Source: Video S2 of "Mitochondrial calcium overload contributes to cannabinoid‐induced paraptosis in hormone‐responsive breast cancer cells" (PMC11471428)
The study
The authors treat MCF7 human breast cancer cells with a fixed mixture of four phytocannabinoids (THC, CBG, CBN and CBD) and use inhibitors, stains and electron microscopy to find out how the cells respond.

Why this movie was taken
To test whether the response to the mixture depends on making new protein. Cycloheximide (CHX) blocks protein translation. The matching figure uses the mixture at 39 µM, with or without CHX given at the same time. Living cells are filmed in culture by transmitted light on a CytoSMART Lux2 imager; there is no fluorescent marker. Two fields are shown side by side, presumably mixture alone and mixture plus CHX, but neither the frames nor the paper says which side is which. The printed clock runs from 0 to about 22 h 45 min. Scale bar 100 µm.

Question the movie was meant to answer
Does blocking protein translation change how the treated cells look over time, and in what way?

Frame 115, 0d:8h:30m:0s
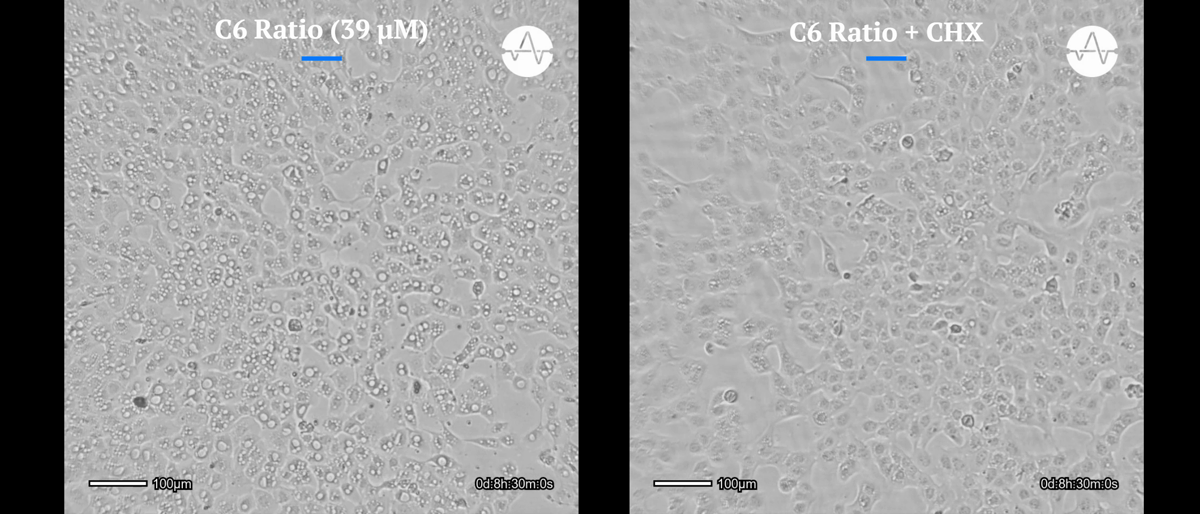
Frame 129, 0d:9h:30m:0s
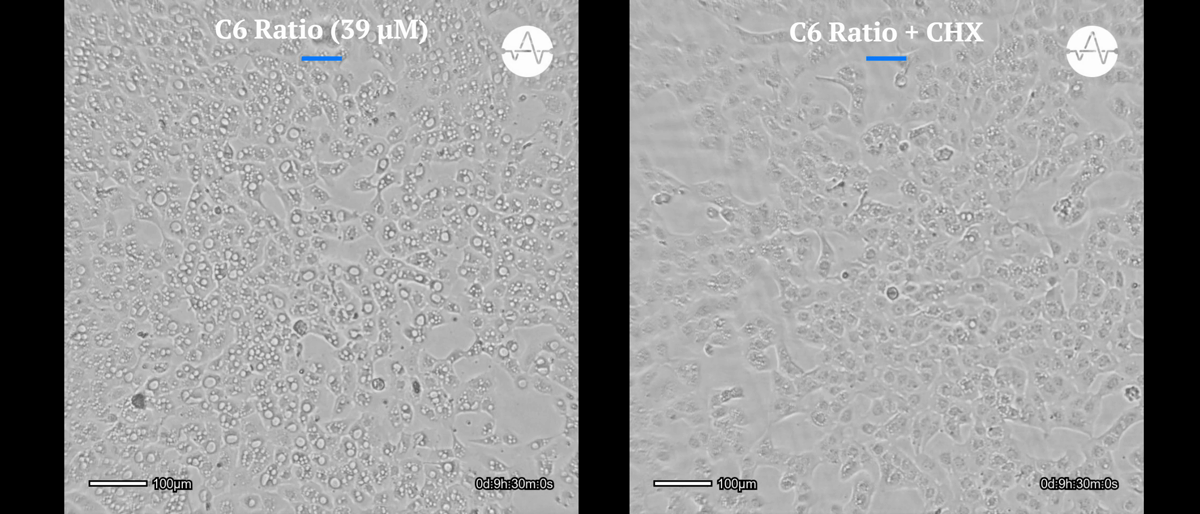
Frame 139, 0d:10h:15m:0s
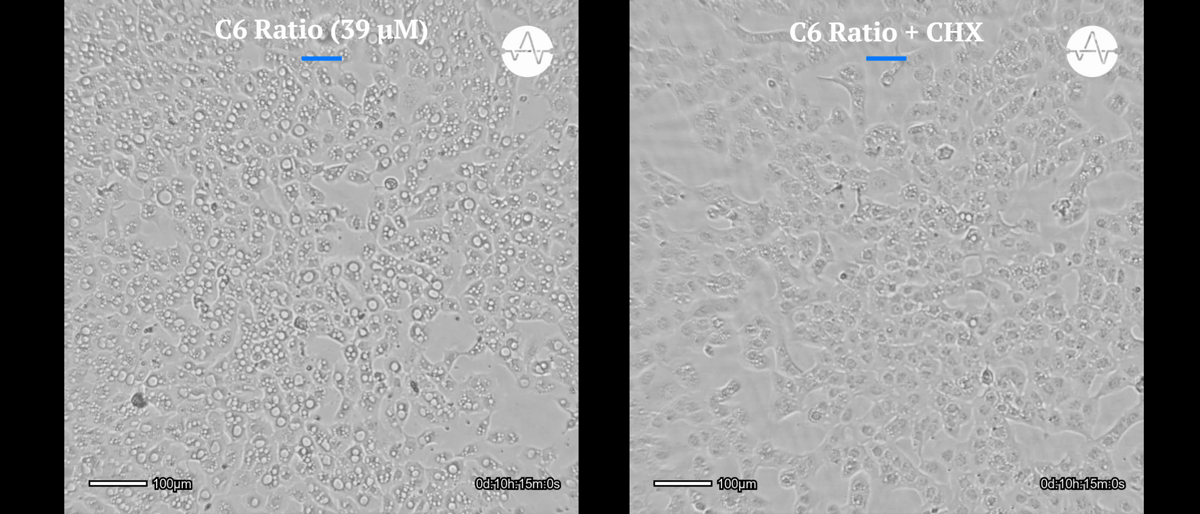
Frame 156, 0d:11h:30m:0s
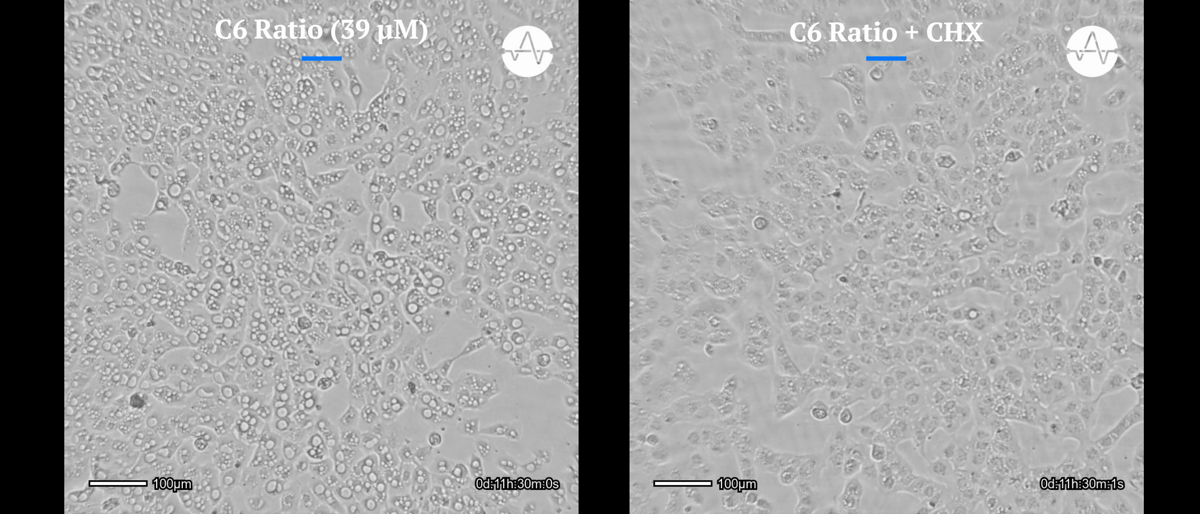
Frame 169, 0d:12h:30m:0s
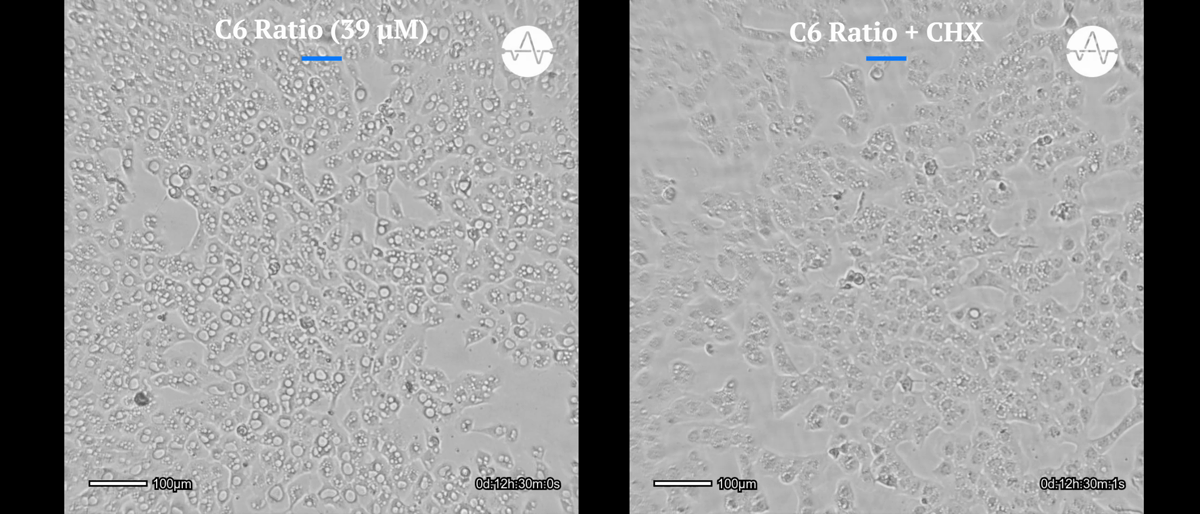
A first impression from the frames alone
The vacuolated sheet first stretches, then converges: cells behind move faster than cells ahead. The flow is not uniform. By eye on the contact sheets, the large dark body and the inert refractile cell drift apart until about 11 h 30, then come closer until the end. From 11 h 30, the left speck moves right fastest (very roughly 20 µm/h), the dark body more slowly (about 15), and the inert cell slowest (about 8). The spacing between speck and inert cell falls by roughly half. Stage drift cannot produce such a gradient. In many epithelia with a free edge, front cells pull ahead and the sheet stretches. Here the rear catches up, as if the tissue were pushed, or actively contracting after an earlier stretch. The notes give only a speed, not this compression. It could couple swelling, contraction and gap refilling. The bodies may slip over their neighbours, so the rates are approximate.

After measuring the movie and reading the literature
Dying cell sheet flows, narrows lengthwise, widens sideways
In one film of a drug-treated cell sheet, the cells drift right and crowd together along that direction after about 11.5 hours, but they spread apart sideways at the same time, so the sheet changes shape and shows no loss of area.

This rests on one field, and the pattern is absent from the only other mixture-alone field (0 of 48 patches). Its cause is untested: there are no force, nuclear or outline data.

The left panel, labelled C6 Ratio (39 µM), is the mixture alone. Its sheet fills with vacuoles yet keeps moving. From three passive bodies the first reader judged that it first stretched and was then compressed from behind.

The late convergence is real. From 11.5 to 22.5 h the speck, dark body and inert cell move right at 21, 17 and 6 µm/h; the two spacings to the inert cell fall 34% and 23%, while the speck and dark body separate. Stage drift does not explain it, since bare substrate in the gap stays near zero along x. The bodies slip by up to about 35 µm, but tracers carried by the tissue from the same points still converge 17-19%.

The earlier stretch is not there: dark-inert spacing changes 3%, speck-inert spacing falls from 3 h, and tissue tracers shorten.

Compression in area also fails. The lower-left tissue shortens along x and widens along y. PIV gives 0.83-0.90, 1.38-1.47 and area 1.17-1.25. Separately tracked features agree: 51 of 78 survive, with x 0.86, y 1.51 and area 1.29 (CI 1.12-1.48); 241 of 348 x-pairs converge and 73 of 73 y-pairs diverge. Against this, the slipping bodies' own triangle loses 15% (a check tracks). Nor does the rear simply catch up: speed peaks inside the sheet, with stretch behind and shortening ahead. The gap grows to about 17 h, then shrinks as another opens at lower left. That a stalled gap lip turns the flow sideways is inference.

Controls narrow the claim. Untreated and CHX fields have 0 of 48 strongly reshaped patches, but C6+DIDS has 26 of 48, and untreated cells show brief local strain rates of similar size. Chance flow in a motile sheet is as likely as any drug-specific cause.

The paper uses the videos only for vacuoles. Fig 5C shows this field with the two dark bodies closer at 24 h, but does not comment on it (also 19, 29, 30). Strain near closing gaps is known in healthy sheets (PMC13404738; PMC5990758), and MCF7 spreading has been mapped (PMC4831833). What is left is a weak, unreplicated case in vacuolated cells. The test would be replicate wells with labelled nuclei.

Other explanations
(1) Areal compression, pushed or contracting after a stretch (the reader's reading): 0.05. For: x-convergence, body triangle -15%. Against: area 1.10-1.29 with CIs at or above 1.00 in every interval, no prior stretch. Pushing along x without area loss cannot be excluded: no force data.
(2) Stage drift, zoom or tracking artefact: 0.03. Against: still gap substrate in x, kymograph, synthetic control, two methods agreeing.
(3) Only the bodies slip: 0.03. Slip up to about 35 µm is real, but tissue converges too.
(4) Ordinary wandering flow of a motile sheet, not tied to vacuoles, drug or gap: 0.5, compatible with the kinematic description. For: absent in the other C6-alone field; C6+DIDS shows strong shape change in 26 of 48 patches; untreated has local along-flow strain to -2.4 %/h. Against: untreated total shape change is smaller (axis ratio max 1.30 vs 1.91), though untreated feature tracks were few (8 of 34).
(5) Swelling of cells spreading the sheet sideways: 0.15; untested.

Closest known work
Nearest: PMC13404738 (opened, passages): PIV of epicardial gap closure with tissue-scale extension-contraction and compression between front and rear. Same: strain along and across a flow near a gap. Differs: healthy proliferating sheet, designed 1.7 mm gap, convergent-extension-like deformation, forces measured. Left as new: only the setting, one film of a vacuolated, drug-treated MCF7 sheet that shortens along and widens across.
PMC5990758 (opened, passages): velocity gradients and backward-moving waves in spreading sheets. Differs: about 2 h period, strips, no vacuoles.
PMC4831833 (opened, passages): PIV of MCF7 clusters; edges fastest, 1.6-3.8 µm/h radially. Here flow is faster and peaks inside.
Not opened: PMC3167843, PMC13469578 and PMC11525174: sheet retraction, holes and rupture. Searches on paraptosis or vacuolation with sheet movement, and cannabinoids with PIV, gave no match in titles and openings.

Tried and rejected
Body tracks at 0 h were wrong across the refocus; data from 1 h are used. First PIV run gave no output and was rerun coarser. Whole-field linear divergence mixes gap and tissue (-0.61 %/h at 11.5-16 h, and -1.34 in the upper half, which does favour local convergence there), so tissue patches were used. Gap area by texture depends on threshold and is unreliable at 1 h. Static striping may bias the CHX field to zero motion, so 'CHX stops flow' is not claimed. DIDS: the last image gave missing values, filled with zero motion. Untreated feature tracking kept only 8 of 34 over 11 h and is uninformative. Patches overlap, so 48 are not independent. No cell counts: vacuoles fuse.

